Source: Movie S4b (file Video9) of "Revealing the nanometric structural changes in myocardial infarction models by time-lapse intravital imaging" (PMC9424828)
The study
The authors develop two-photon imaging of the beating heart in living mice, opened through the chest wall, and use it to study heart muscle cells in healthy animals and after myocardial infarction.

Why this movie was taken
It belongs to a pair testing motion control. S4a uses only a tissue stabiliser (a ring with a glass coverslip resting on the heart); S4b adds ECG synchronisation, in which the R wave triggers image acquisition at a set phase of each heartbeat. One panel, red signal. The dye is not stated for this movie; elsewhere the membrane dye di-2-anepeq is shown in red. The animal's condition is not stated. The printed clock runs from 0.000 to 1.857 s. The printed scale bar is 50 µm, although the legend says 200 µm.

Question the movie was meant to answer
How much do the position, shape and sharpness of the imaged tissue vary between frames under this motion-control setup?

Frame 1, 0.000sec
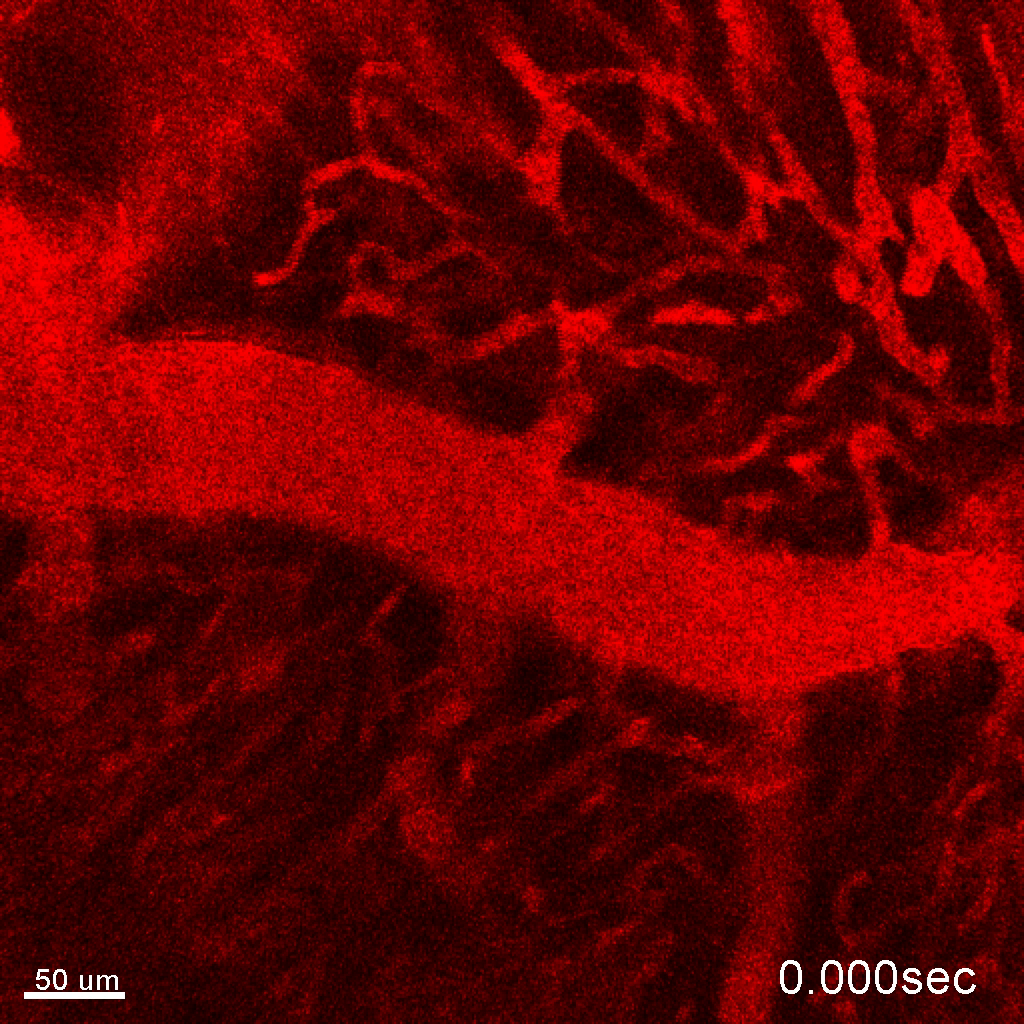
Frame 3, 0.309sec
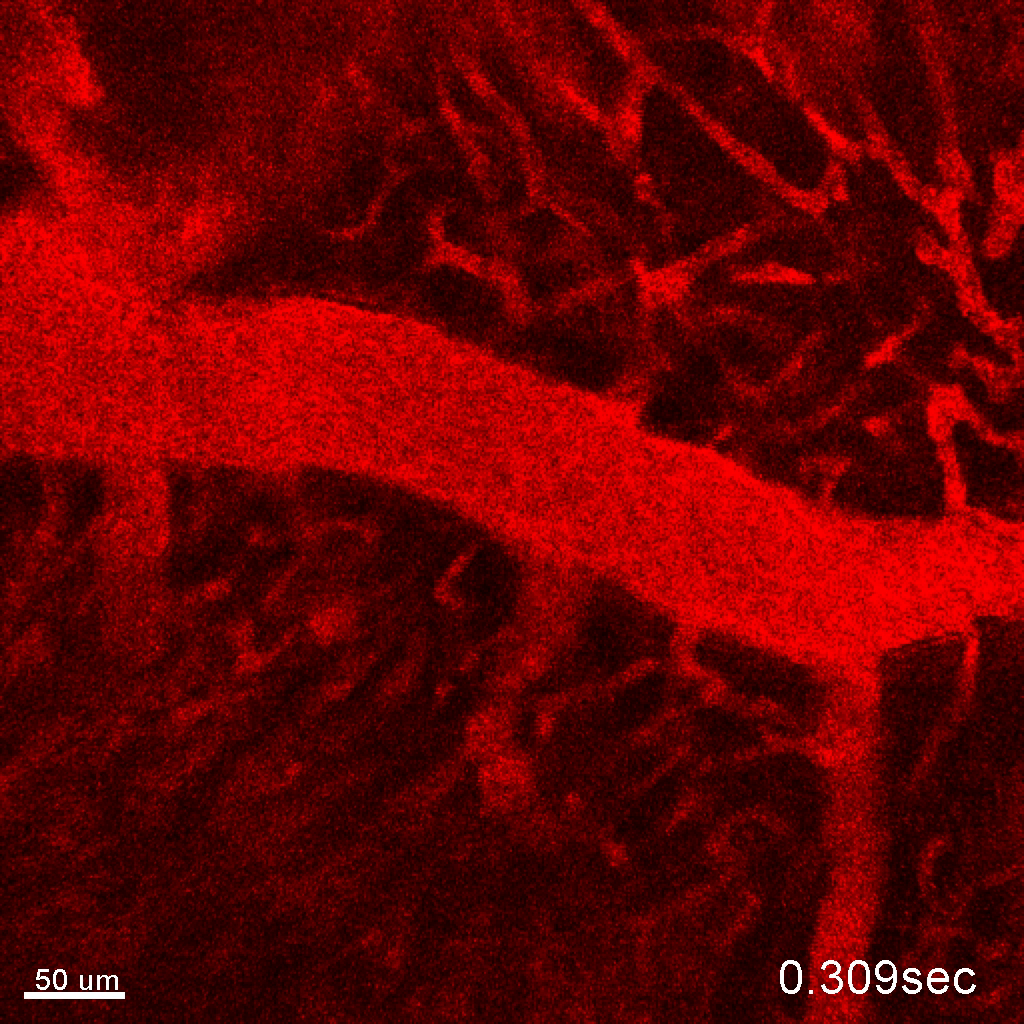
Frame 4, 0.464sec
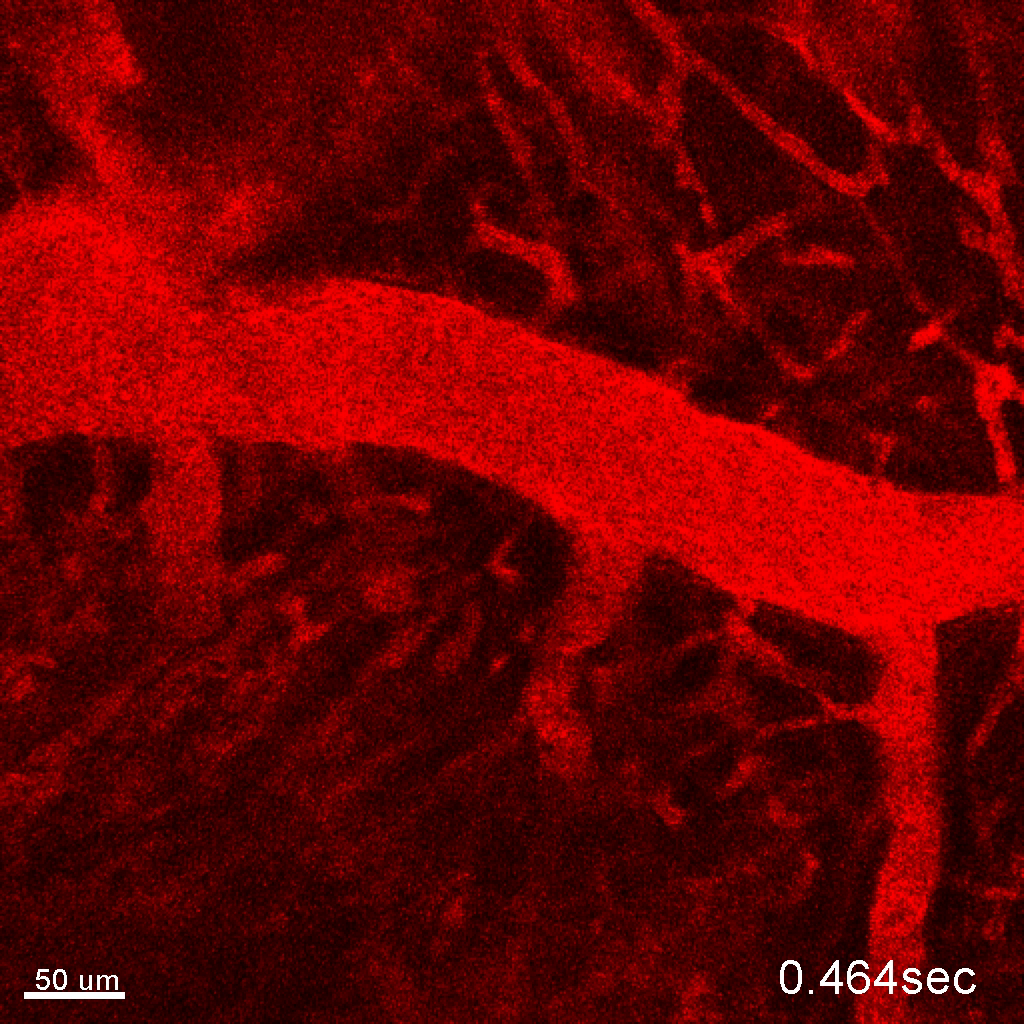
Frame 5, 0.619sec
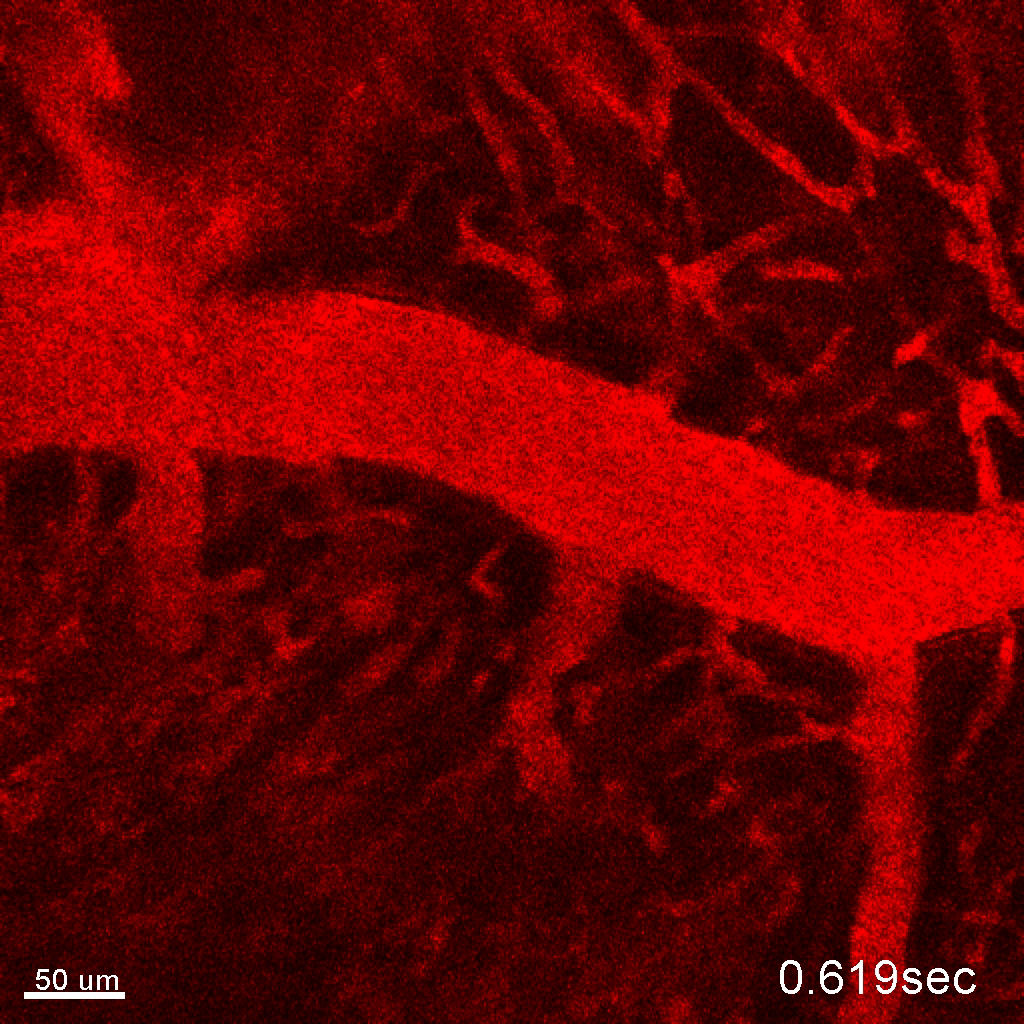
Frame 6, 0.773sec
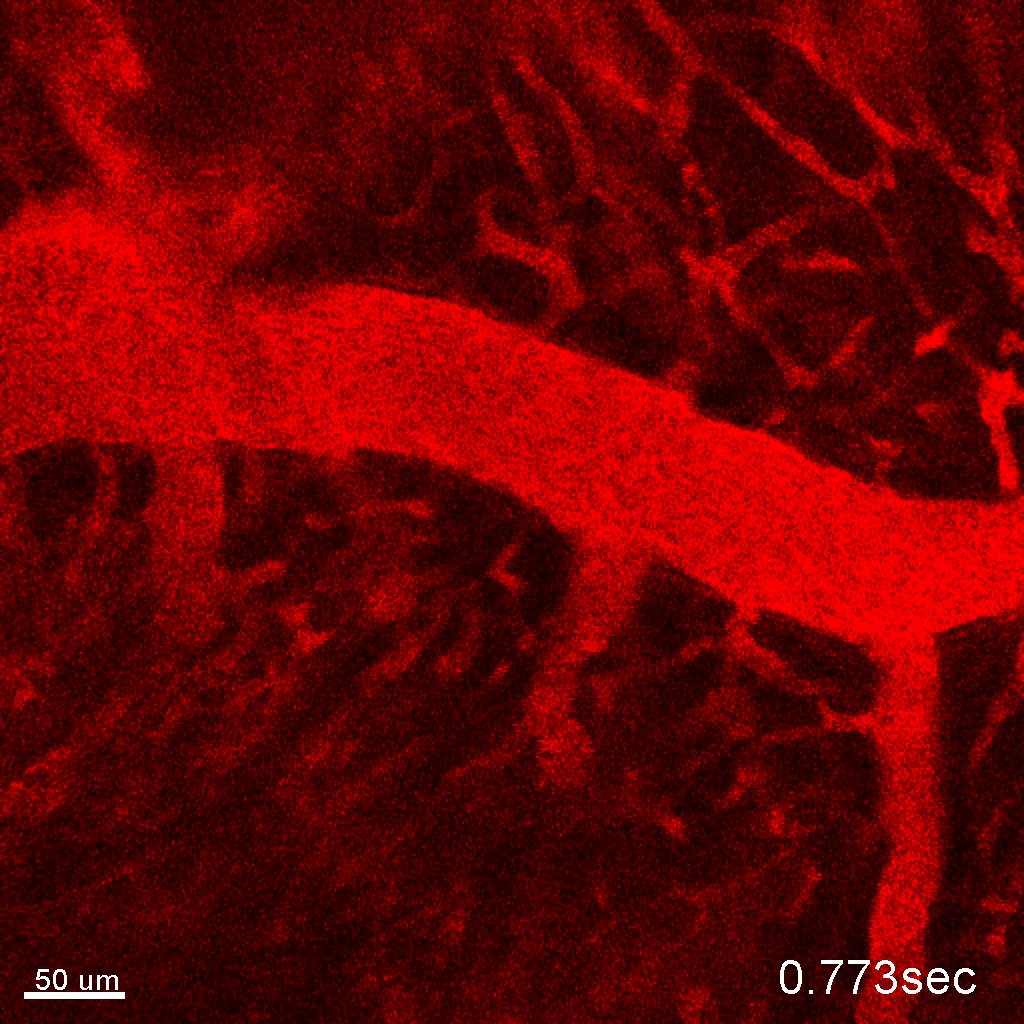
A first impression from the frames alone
Vessel borders show no heartbeat-scale ripple within any in-plane frame. Seen: the vessel borders are smooth, without repeated waviness down the field, although the wall moves by 10–70 µm between samples. Known: 0.155 s spans roughly one or two beats of an anaesthetised mouse heart. If each image took most of that interval to scan, a beating wall should move out and back within the picture and leave ripples. Inference: either the scan occupies a short part of each interval, as expected for gated or fast acquisition, or the stabiliser almost abolished beat motion here, or the heart was beating unusually slowly. The first option favours the ECG-synchronised identity that the even clock argued against. Against it, the stretch gradient at 1.392 s extrapolates to wall travel per scan similar to the 45–70 µm step per interval, which suits a slow continuous scan. That tension makes this worth resolving.

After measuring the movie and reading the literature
Fast triggered scan explains smooth vessel edges
The vessel edges show no heartbeat ripple, most likely because each picture takes about a thirtieth of a second and is started about once per heartbeat; tissue motion shows instead as a smooth stretch, slant or bend down the picture.

What cannot be tested comes first: this file has no line times or ECG, and a scan locked to the heartbeat would hide any distortion shared by all images. The cause is therefore partly inferred.

A mouse heart beats about every 150 ms, so a picture drawn line by line over that time should be bent by the beat. The reader saw no ripples along the vessel borders and asked whether the scan was fast, the heart held still, or the heart slow.

Repeated ripple is not seen, but the borders are weak evidence. An artificial 20 um sway at two beats per picture showed on two of three borders; at one beat per picture it vanished into the vessel's own curve. Row-by-row displacement between images is more sensitive, detecting 3 um. In 14 pairs from 10 images, the one-beat term was at most 1.5 um in 10. It rose to 2.6-5.6 um in the other four, three of which involve frame 10, an image with a single smooth 16-20 um bow.

The images are not motion-free. Displacement varies more down the frame than across it in 13 of 14 pairs; pair 1-9 is the exception and suggests tilt or strain. The pattern repeats in 6 of 6 pairs of Video4, whose uneven clock suits per-beat triggering, and in 6 of 8 pairs of Video1, clocked at 33 ms. Video8 showed it in 1 of 5 pairs, with little distortion of any kind; Video2 moved too little to test. I infer tissue travelling during scans that last a fraction of a beat. Since Video1 shows no obvious ripple either, missing ripple points to a fast scan and does not show gating.

The source gives the likely reason: a 30 Hz resonance scan started by the R wave. Supplementary Figure S4b shows this field as the ECG-synchronised case at 0, 161, 310 and 470 ms. The movie's even clock runs through two held pictures, so it is poor evidence against triggering. In triggered images, stretch within a frame and steps between frames are separate quantities, so their similar size says little about scan duration.

The reader's first option is favoured, mainly by the paper; ripple-free borders alone do not favour ECG gating. The nearest known work, a cardiac microscopy review (PMC4428079), already describes in-frame scan distortion and triggering, and a rat-heart study reports it in practice. What remains is a caution for this data set: images presented as triggered can keep distortion along the scan's slow axis.

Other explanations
(1) Slow continuous scan filling most of 0.155 s: about 7%. FOR: even clock; frame 10 carries a 16-20 um bow with a one-beat term of 4.7-5.6 um in two of its pairs. AGAINST: 10 of 14 pairs stay at or below 1.5 um where 3 um is detectable; Methods and Figure S4b. Locked to the beat, it is not excluded by pixels.
(2) Fast 33 ms scan without trigger (labels exchanged or frames selected): about 7%. FOR: Video1 has no obvious ripple at 33 ms without relying on triggering; frame 8 leaves the plane; Video8, nominal S4a by file order, is steadier. AGAINST: Figure S4b labels this field ECG-synchronised.
(3) Stabiliser abolished beat motion: about 2%. AGAINST: shifts up to 31 um in fitted pairs, frame 8 out of plane, bow in frame 10.
(4) Very slow heart: about 3%. AGAINST: intervals near 155 ms if triggered per beat; ECGs in Figures 1B and S2 show beats of roughly 170-260 ms (read by eye). Heart rate in this animal was not measured.
(5) Other or mixed: about 3%. As a separate sub-claim, directional tissue strain or tilt rather than scan skew for the stretch: about 12%; pair 1-9 suggests some real tilt or strain.

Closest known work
Nearest: PMC4428079 (opened), review of cardiac laser-scanning microscopy: in-frame distortion depends on scan timing and organ speed; describes prospective ECG triggering and cites constant-velocity correction of planar in-frame distortion. Same principle; left over is only its size in this data set.
PMC6207786 (opened): beating rat heart, two-photon with stabiliser; says the image was distorted by tissue movement during each frame's scan. Same effect; corrected by registration.
PMC7187339 (opened): review of intraframe artefacts, gating and line-by-line correction. Same principle.
PMC9424828 (source, opened): gives the fast scan and trigger.

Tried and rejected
Border tracing as sole test: 20 um single-beat distortion is absorbed by the curve fit. Tracing frames 1 and 9: tracer jumped to capillaries. Noise correlation for scan settings: uninformative, script ended early on a movie of another size. Video2 similarity over time: weak recurrence near 26 frames, unused. Video2 early pairs: too little motion to test. Earlier limit to five close pairs was too favourable and was extended to 14, which brought out the frame 10 failures. Checks returned 'unknown movie'.

